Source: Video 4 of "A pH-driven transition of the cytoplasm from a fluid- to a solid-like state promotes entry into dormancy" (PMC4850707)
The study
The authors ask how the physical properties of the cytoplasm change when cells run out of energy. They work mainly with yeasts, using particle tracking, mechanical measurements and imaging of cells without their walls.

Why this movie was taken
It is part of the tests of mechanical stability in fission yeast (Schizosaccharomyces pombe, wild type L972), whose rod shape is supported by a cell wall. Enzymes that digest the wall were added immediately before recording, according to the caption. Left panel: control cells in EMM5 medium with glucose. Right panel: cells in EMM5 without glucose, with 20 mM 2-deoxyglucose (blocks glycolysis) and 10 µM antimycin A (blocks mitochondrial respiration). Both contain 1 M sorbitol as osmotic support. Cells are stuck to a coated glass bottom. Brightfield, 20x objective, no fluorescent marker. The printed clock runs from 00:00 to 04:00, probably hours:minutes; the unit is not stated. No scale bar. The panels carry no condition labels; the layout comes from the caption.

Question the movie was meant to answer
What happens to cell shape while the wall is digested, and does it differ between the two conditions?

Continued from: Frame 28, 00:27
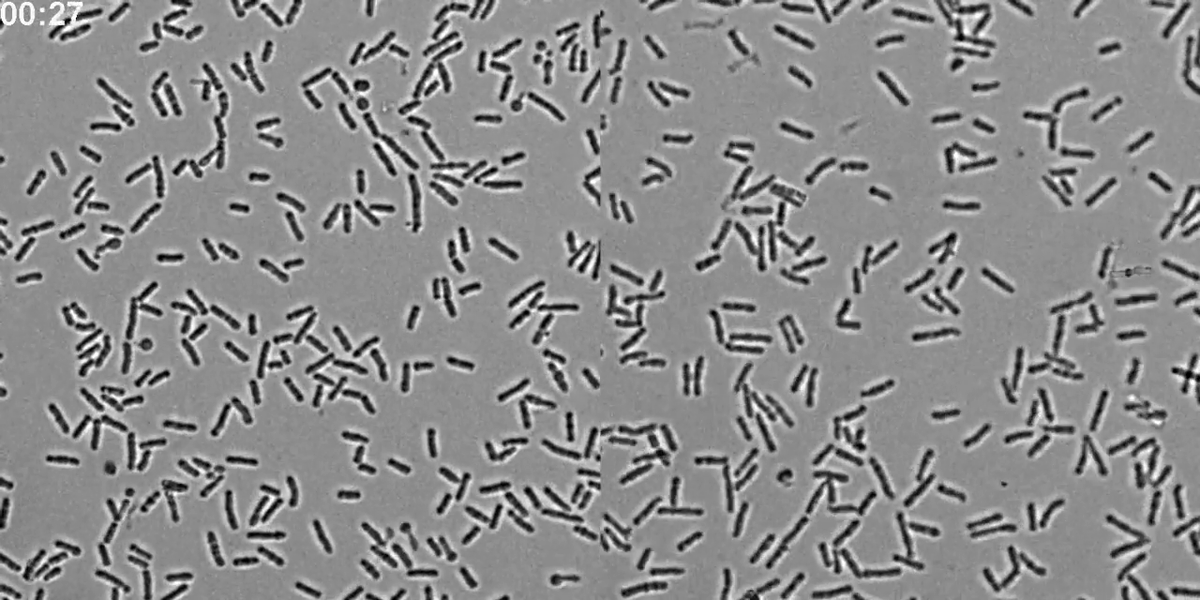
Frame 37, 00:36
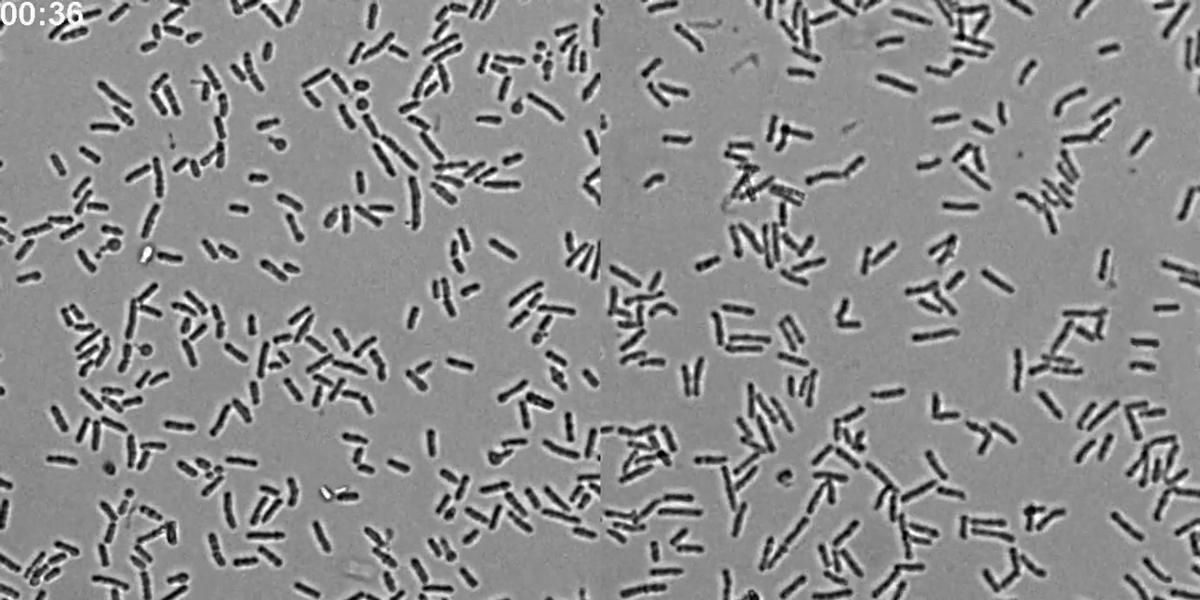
Wall failure in the fed population still proceeds cell by cell, as expected if local wall thickness and enzyme access set when each pole gives way. By about 00:32, a short fed rod in a small pair has a round body at one end; the association lasts to 00:36, suggesting another escape of fluid cytoplasm. Another fed rod, at the end of a short row, has become a plump oval, perhaps swelling as its whole wall softens, although tilt is possible. Older spheroplasts stay smooth and about the same size, so their membranes probably remain sealed. The isolated knobbed rod drifts toward the edge of the field at 00:28 and is carried away, so its apparent emptying cannot be followed further.

The starved cells slide and regroup more but remain slim rods, and several attached ones hold the same bend or hook throughout, so these shapes are not just overlaps. The hollow remnant with a dark core vanishes within one clock unit, confirming that it was loose, while a fainter, elongated ghost stays put beside a rod. The one persistent round body does not change. The difference strengthens: fed cells that open become drops, while starved cells that have slimmed and bent stay as they are, although most fed walls still hold too.

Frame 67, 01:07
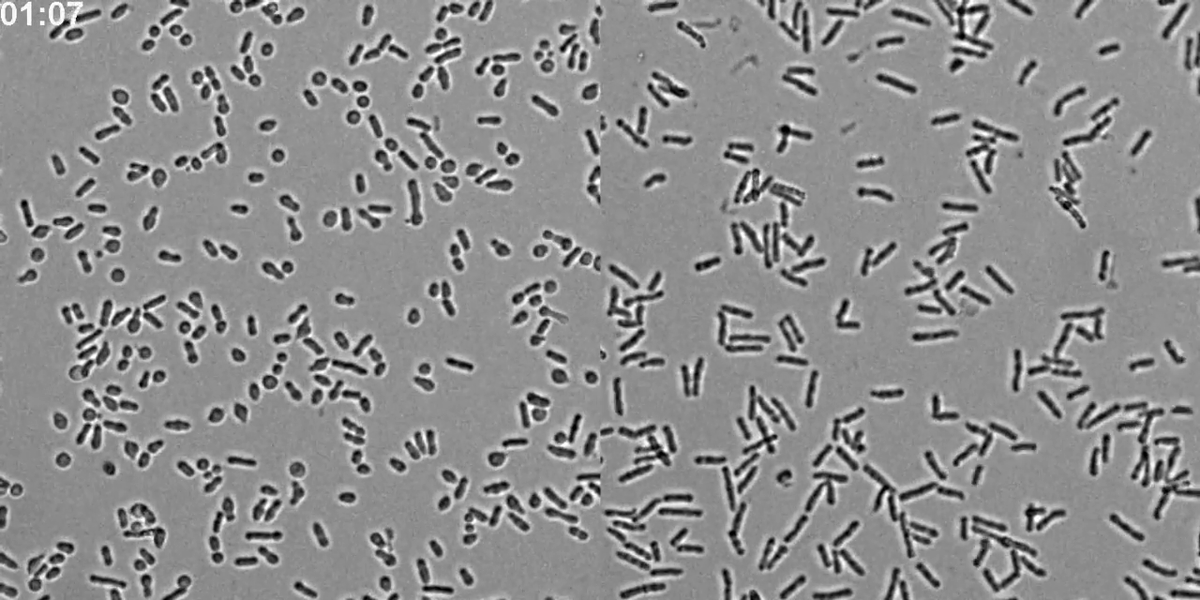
The glucose-fed population has now passed from scattered escapes to widespread wall failure, and its cytoplasm behaves as a fluid. Fed rods that can be followed shorten by about 1% per clock unit through much of this interval, so many draw in gradually as the wall yields, besides those that bud out at one end. Round bodies increase steadily from about 00:41 and are common by 00:57. By 01:07 roughly a third of the separable fed cells are round, with ovals, teardrops, knobbed rods and a good number of plain rods among the rest. One round body trails a pale, thin remnant, probably its emptied wall. The plump oval at the end of a short row is now round, so softening and swelling explain it better than tilt. Not every drop survives: one dark fed sphere fades to a pale ring by about 01:06 and then disappears, probably by lysis.

Starved cells still slide, arrive and regroup as slim rods, straight or bent, with no clear rounding. A faint granular patch in one group could be cast-off wall, lysed contents or debris. The two populations now clearly differ. A solidified cytoplasm would explain this. Slower digestion is a weaker alternative, because the starved cells slimmed and lengthened by about 00:20, before most fed cells yielded; lower turgor, which pushes less, remains possible. The frames do not show whether each intact starved rod is wall-free.

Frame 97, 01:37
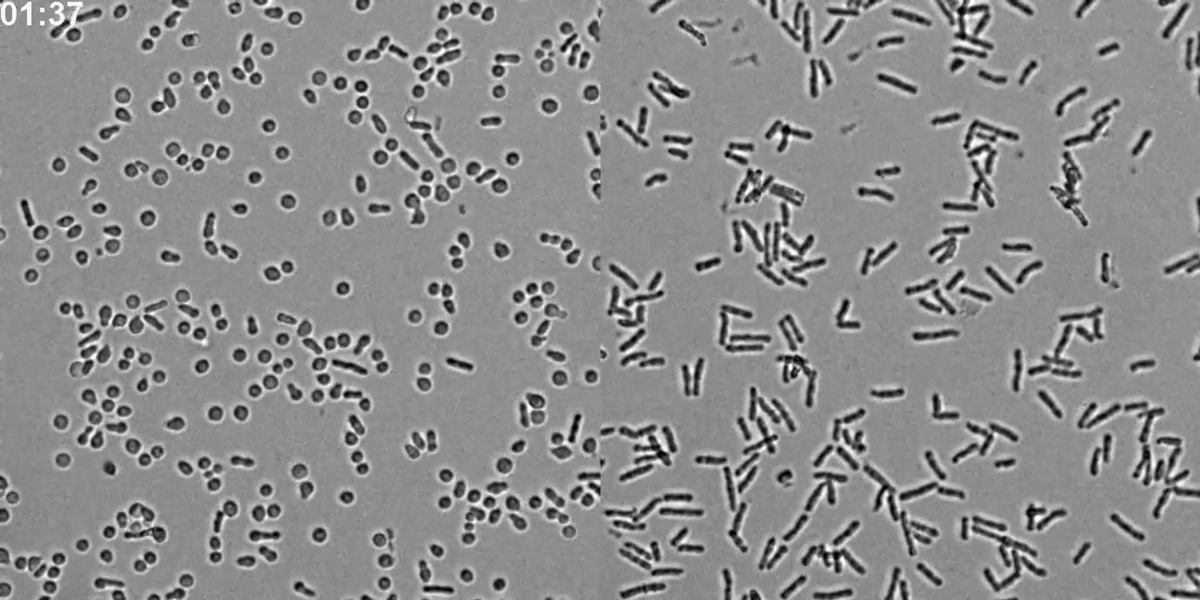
The glucose-fed population is completing its conversion to spheroplasts, as expected of fluid cytoplasm once its wall no longer carries load. Many of the ovals and teardrops become smooth spheres, progressively rather than in one burst; round cells reach half of the separable cells at about 01:25 and about two thirds by 01:37. Most rounded cells are still dark and sharp-edged, so their membranes are probably sealed; membrane tension can draw flowing contents into a sphere. One fed rod that had already turned pale keeps shrinking toward the sphere at its end, so even a cell that has lost contrast can draw in. A thin outline lands beside a dark rod at about 01:09 and thickens into a round body by 01:37, probably a late-arriving cell above the focal plane that rounds as well. The surviving rods presumably have thicker or less accessible walls.

Starved cells remain rods, many holding their outline throughout while others arrive or slide away. Bent ones keep the bends they acquired earlier, and no attached rod clearly bends further. An irregular clump appears by 01:32, probably from cells landing on neighbours. The contrast is now strong. The early slimming and bending of the starved rods argue that their walls were breached, but residual wall could still support some of them.

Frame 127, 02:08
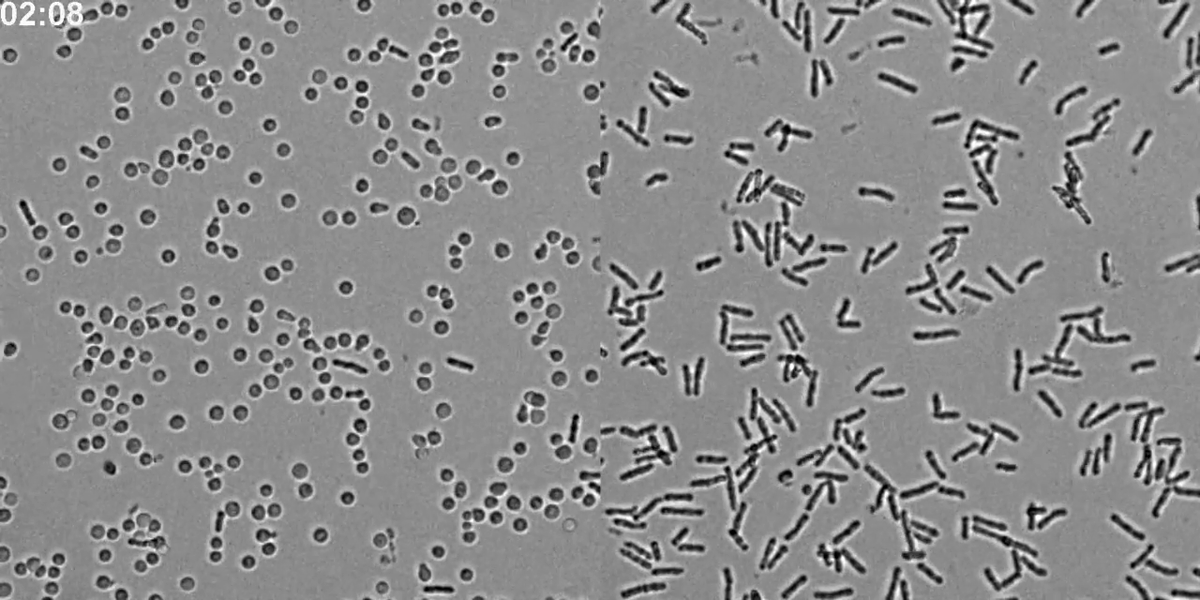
The glucose-fed population has almost finished turning into spheroplasts, and its conversion is slowing because few walled cells remain. Most of the ovals, teardrops and knobbed bodies left at 01:37 become smooth spheres by 02:08, so even cytoplasm caught partway relaxes once the wall yields, as a fluid should. A handful of rods stay straight beside fully round neighbours, most likely because their walls resist digestion. The spheres do not swell, yet as a group they have begun to lose contrast while the remaining rods have not. Swelling by water uptake does not explain that; they may be slowly losing contents, or the last wall material around them. A few are already pale rings, probably lysed or leaking, so sorbitol protection is not perfect.

The starved cells that stay attached keep almost exactly the same outlines, including bent ones, which neither straighten nor round. New rods land and others leave, but this is drift. The irregular clump also persists without its members rounding or merging. Such stability fits a solid-like cytoplasm. Walls that resisted the enzymes would also give stable rods, but would not readily explain why these cells grew slimmer, longer and bent early in digestion.

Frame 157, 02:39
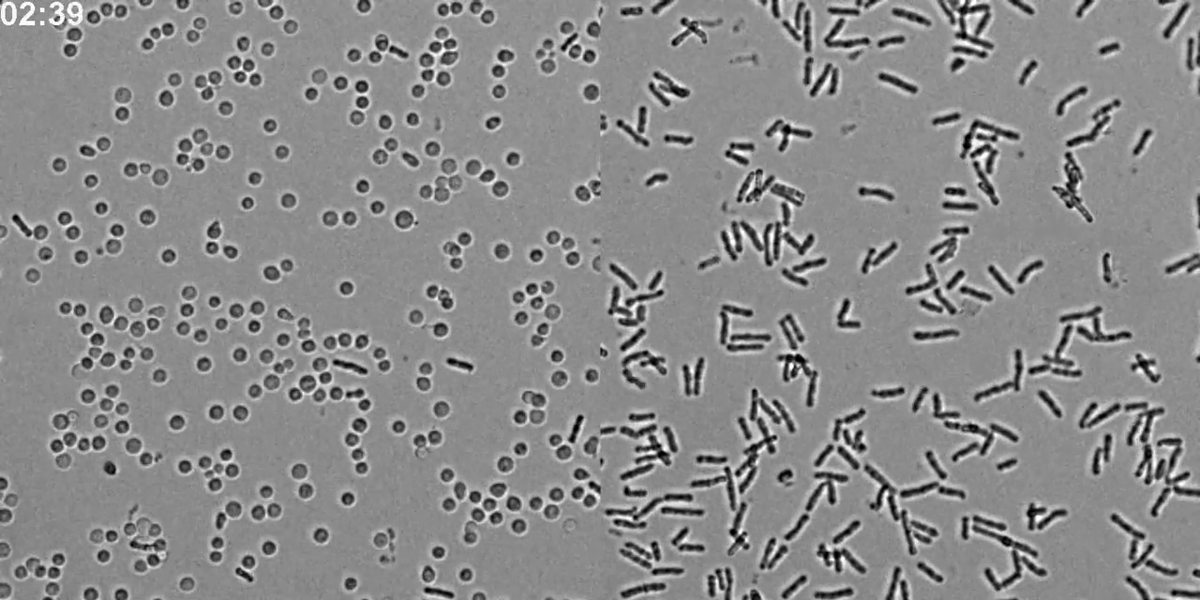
The glucose-fed population has nearly reached its endpoint: about nine in ten separable cells are now round. The spheres show no general swelling, coalescence or bursting, so most are close to osmotic balance in sorbitol. They continue to grow paler, however, while the rods beside them stay dark, so intact outlines do not guarantee that the membranes are fully tight; slow loss of contents is possible. A few stragglers become more compact, but several rods remain straight beside round neighbours throughout. These rods show that fed cells also keep their shape when the wall presumably resists digestion, so shape alone cannot prove a solid interior.

Attached starved cells, straight and bent alike, keep their outlines, with no convincing conversion to spheres. One loose rod swings and slides until it meets a neighbouring group, without visibly bending or rounding; other rods land across neighbours to form crosses. Small round profiles appear briefly in crowded groups, then vanish, more like cells on end or passing than stable spheroplasts. The granular patch also persists without spreading. This durability fits solid-like cytoplasm, and the early slimming and bending fit wall loss, though wall removal is not shown cell by cell.

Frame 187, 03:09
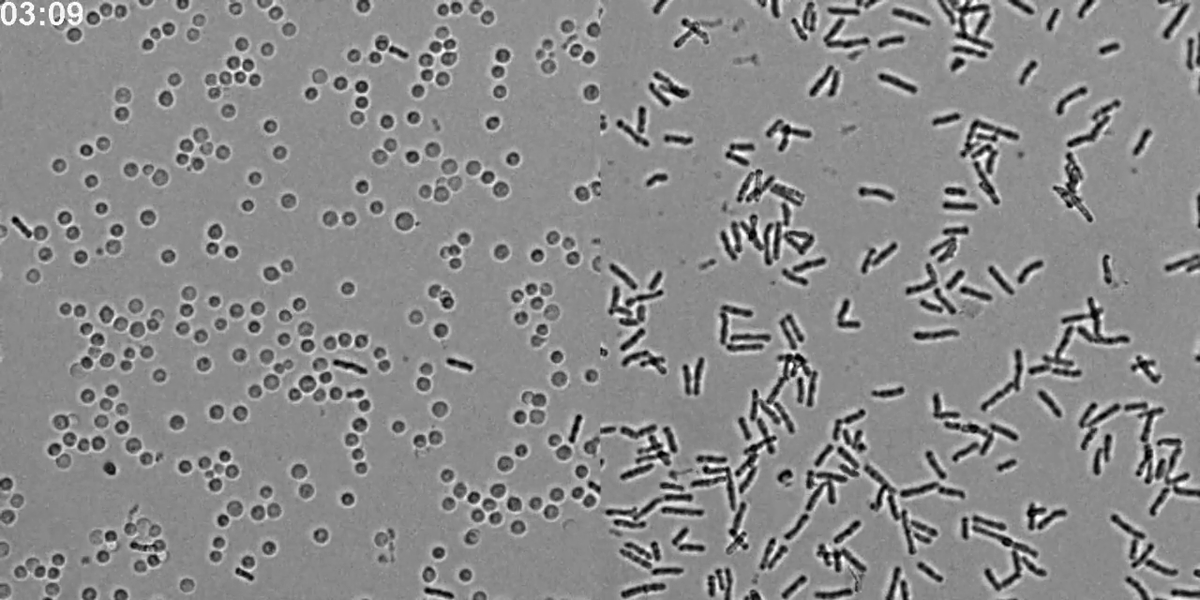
The last fed stragglers are losing their wall constraint, so even late-released cytoplasm still flows. Several remaining ovals and teardrops, and at least one short rod, become compact and round one at a time, while established spheroplasts keep their size and continue to fade gradually. A few rods stay straight and dark throughout, presumably because their walls resist digestion. The round shape is thus stable, although the falling contrast leaves open a slow loss of contents.

Starved cells that stay attached, including bent ones, again keep their outlines and lengths. New rods land and bridge two groups, and a short bent rod turns and then leaves, but none rounds.

A pale, thin body with a darker end lies among the starved cells from about 02:46 and stays to 03:09. Dark rods had passed over that spot just before, but the ground there was bare at 02:43, so it is more likely a remnant that was carried in or left behind than an attached cell emptying in place. It keeps its elongated form, as a vacated wall or a lysed cell that never rounded would, and cannot show by itself that intact starved cells lack walls.

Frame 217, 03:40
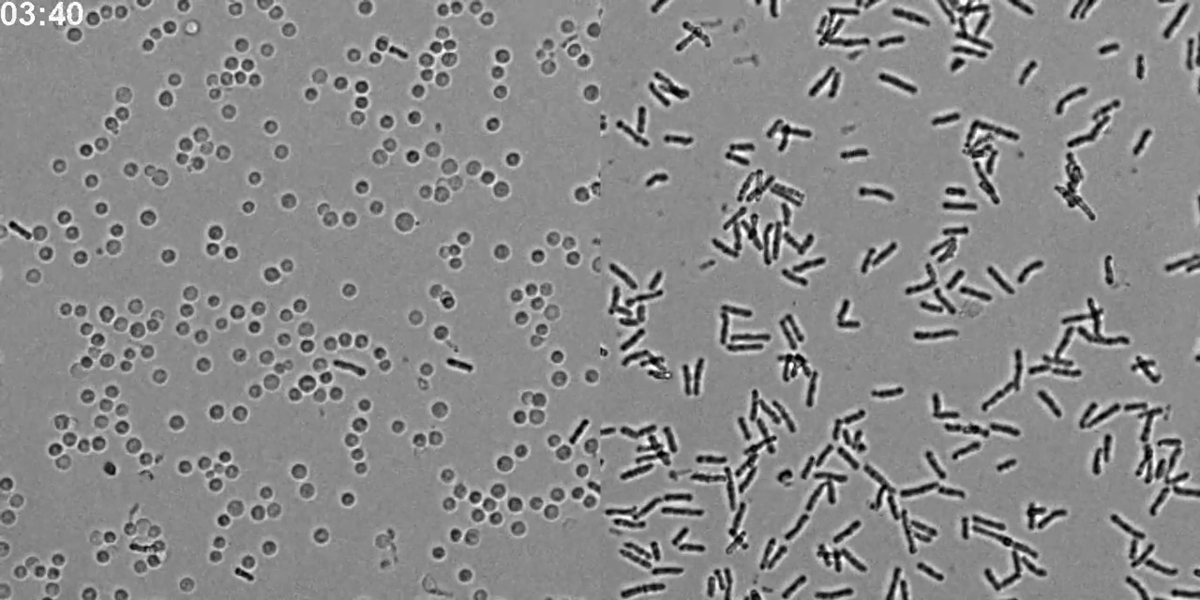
The fed population is essentially at its endpoint: nearly all cells are spheroplasts that keep their size, as drops of fluid cytoplasm close to osmotic balance would, though they go on losing contrast. One straggler shows a late escape: a short, dark teardrop at the end of a chain of spheres draws into a compact body by about 03:25, breaks free of the chain, and stays round and dark as it drifts and comes to rest among other cells. Freshly rounded cells are thus darker than old spheroplasts, which supports a slow loss of contents or of residual wall after rounding. Another fed rod, still dark at 03:37, is gone one clock unit later together with the oval cell beside it, as a pale, looped remnant lands there. Losing both at once points to cells being swept away rather than to one rod lysing. Several other rods remain straight and dark, presumably with resistant walls.

The attached starved cells, straight and bent, keep their lengths and outlines. Loose rods land, leave or regroup, thinning some clusters, but none visibly rounds. The granular patch persists without spreading. This stability still favours solid-like cytoplasm in cells whose walls had probably loosened early, although it cannot prove that every rod is wall-free.

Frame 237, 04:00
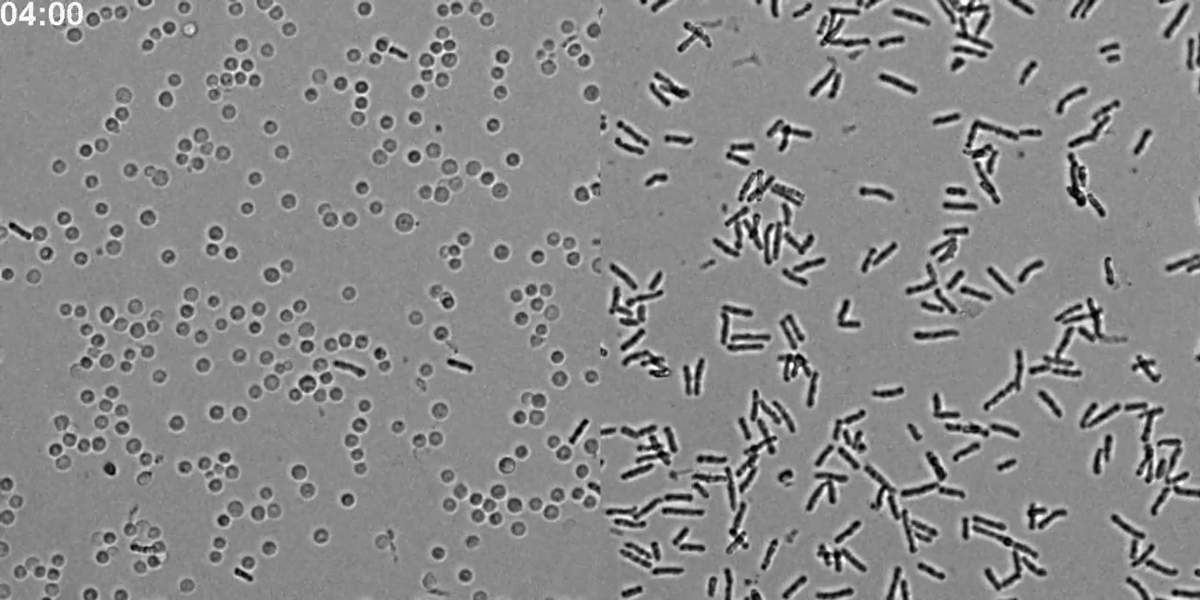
The fed population has reached its endpoint: nearly every cell is a spheroplast that has held its size without fusing or swelling, so the round form is stable. The spheres are paler than at 01:37, by about 40% in contrast for those that can be matched, while the half dozen remaining straight rods, presumably inside resistant walls, stay dark. The spheroplasts may therefore have been slowly losing contents, and not all need be sealed or alive.

Starved cells remain dark rods, straight or bent, and loose ones only land, leave or shift. One starved rod at the end of a branched group, however, turns pale and thin within one clock unit, at about 03:53. The pale body keeps its position and roughly its length, and is still so at 04:00. A dark rod lies across its inner end for that single frame and is then gone. The cell may have lost its contents without first rounding, or the dark body may itself have slipped out and left an elongated wall behind; a passing rod could also explain the overlap. Either reading points to a breached wall and to contents that did not form a drop.

Over four clock units, probably hours, fed cells round and starved cells do not. Solid-like cytoplasm fits this best, supported by the early slimming and bending of the starved rods, yet brightfield cannot show which rods still carry wall; a wall stain or mechanical measurement is needed.

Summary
A fission yeast's wall holds it as a rod. When enzymes digest the wall, membrane tension should round a cytoplasm that can flow, while a solid-like one could keep the rod. Both populations began as rods at 00:00. The first clear fed spheroplast appeared by 00:14, beside a collapsed, pale remnant, and others followed one by one. From about 00:41 wall failure became widespread: fed rods shortened gradually or budded out at one end. About a third were round by 01:07, half by about 01:25, two thirds by 01:37, and most by 02:08. The spheres then kept their size to 04:00 (probably hours:minutes) but slowly lost contrast, by about 40%, so their membranes may not all have stayed tight. About half a dozen fed rods persisted and stayed dark.

The energy-depleted cells did change shape, early and differently. Between about 00:10 and 00:17 dozens of rods lengthened abruptly, often by 10–20%, while becoming slimmer, and many gained kinked or hooked ends. They probably slid partly or wholly out of their walls as rods. From about 00:25 attached cells kept those slim, straight or bent outlines to the end; loose ones slid, landed or left. None visibly became a stable sphere, though a few left elongated ghosts. A cytoplasm that turned solid-like without energy would explain this.

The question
The movie answers the shape question clearly. During digestion, nearly all glucose-fed cells round up, whereas energy-depleted cells become slimmer and often bent but stay rods. The populations match at 00:00, already differ in the way they deform by 00:14–00:23, and differ strongly at 02:08 and 04:00. A few fed rods and a few round bodies among the starved cells are exceptions.

The cause is only partly answered. Solid-like cytoplasm fits best. Slower digestion is unlikely to be the whole story, because starved rods deformed before most fed cells yielded, but lower turgor could still contribute, and brightfield does not show which rods carry residual wall. Companion recordings of the study support the solid-like reading: at higher magnification, energy-depleted rods slip out of pale sheaths and stay slim, bent rods; and in cells treated with the proton carrier DNP, those at pH 7.4 round while those at pH 5.5 stay rod-shaped, pointing to acidification as a possible trigger. In ordinary fission yeast, wall removal gives round spheroplasts (PMC3240611).

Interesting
1. Some fed cells form a knob or teardrop at one end before becoming round, while others shorten evenly. Cytoplasm may escape where growth makes the polar wall thinner or more accessible. I am fairly confident of the shapes, less of the cause. Imaging a glucan stain and a membrane marker at higher magnification, comparing growing and non-growing poles, would test this.

2. Some starved rods are replaced by elongated ghosts, including one at about 03:53. Either the cell lysed without rounding, or its body slipped out and left the wall behind; at 03:53 a dark rod lay across the ghost for one frame. Confidence is low to moderate, with few cases. A wall stain with a cytosolic fluorescent protein and a dead-cell dye would separate these.

3. Starved rods bend during wall digestion and stay bent. About one in twenty was bent at 00:00 and 10–20% from about 00:14 on, while walled fed rods stayed near one in twenty; individual straight rods can be seen to kink within one clock unit. Confidence is fairly high for the bending, moderate that it reflects squeezing of a solid-like body out of its wall. Repeating this without enzymes, then restoring glucose and washing out the inhibitors, would show whether bending needs digestion and whether the cells then round.

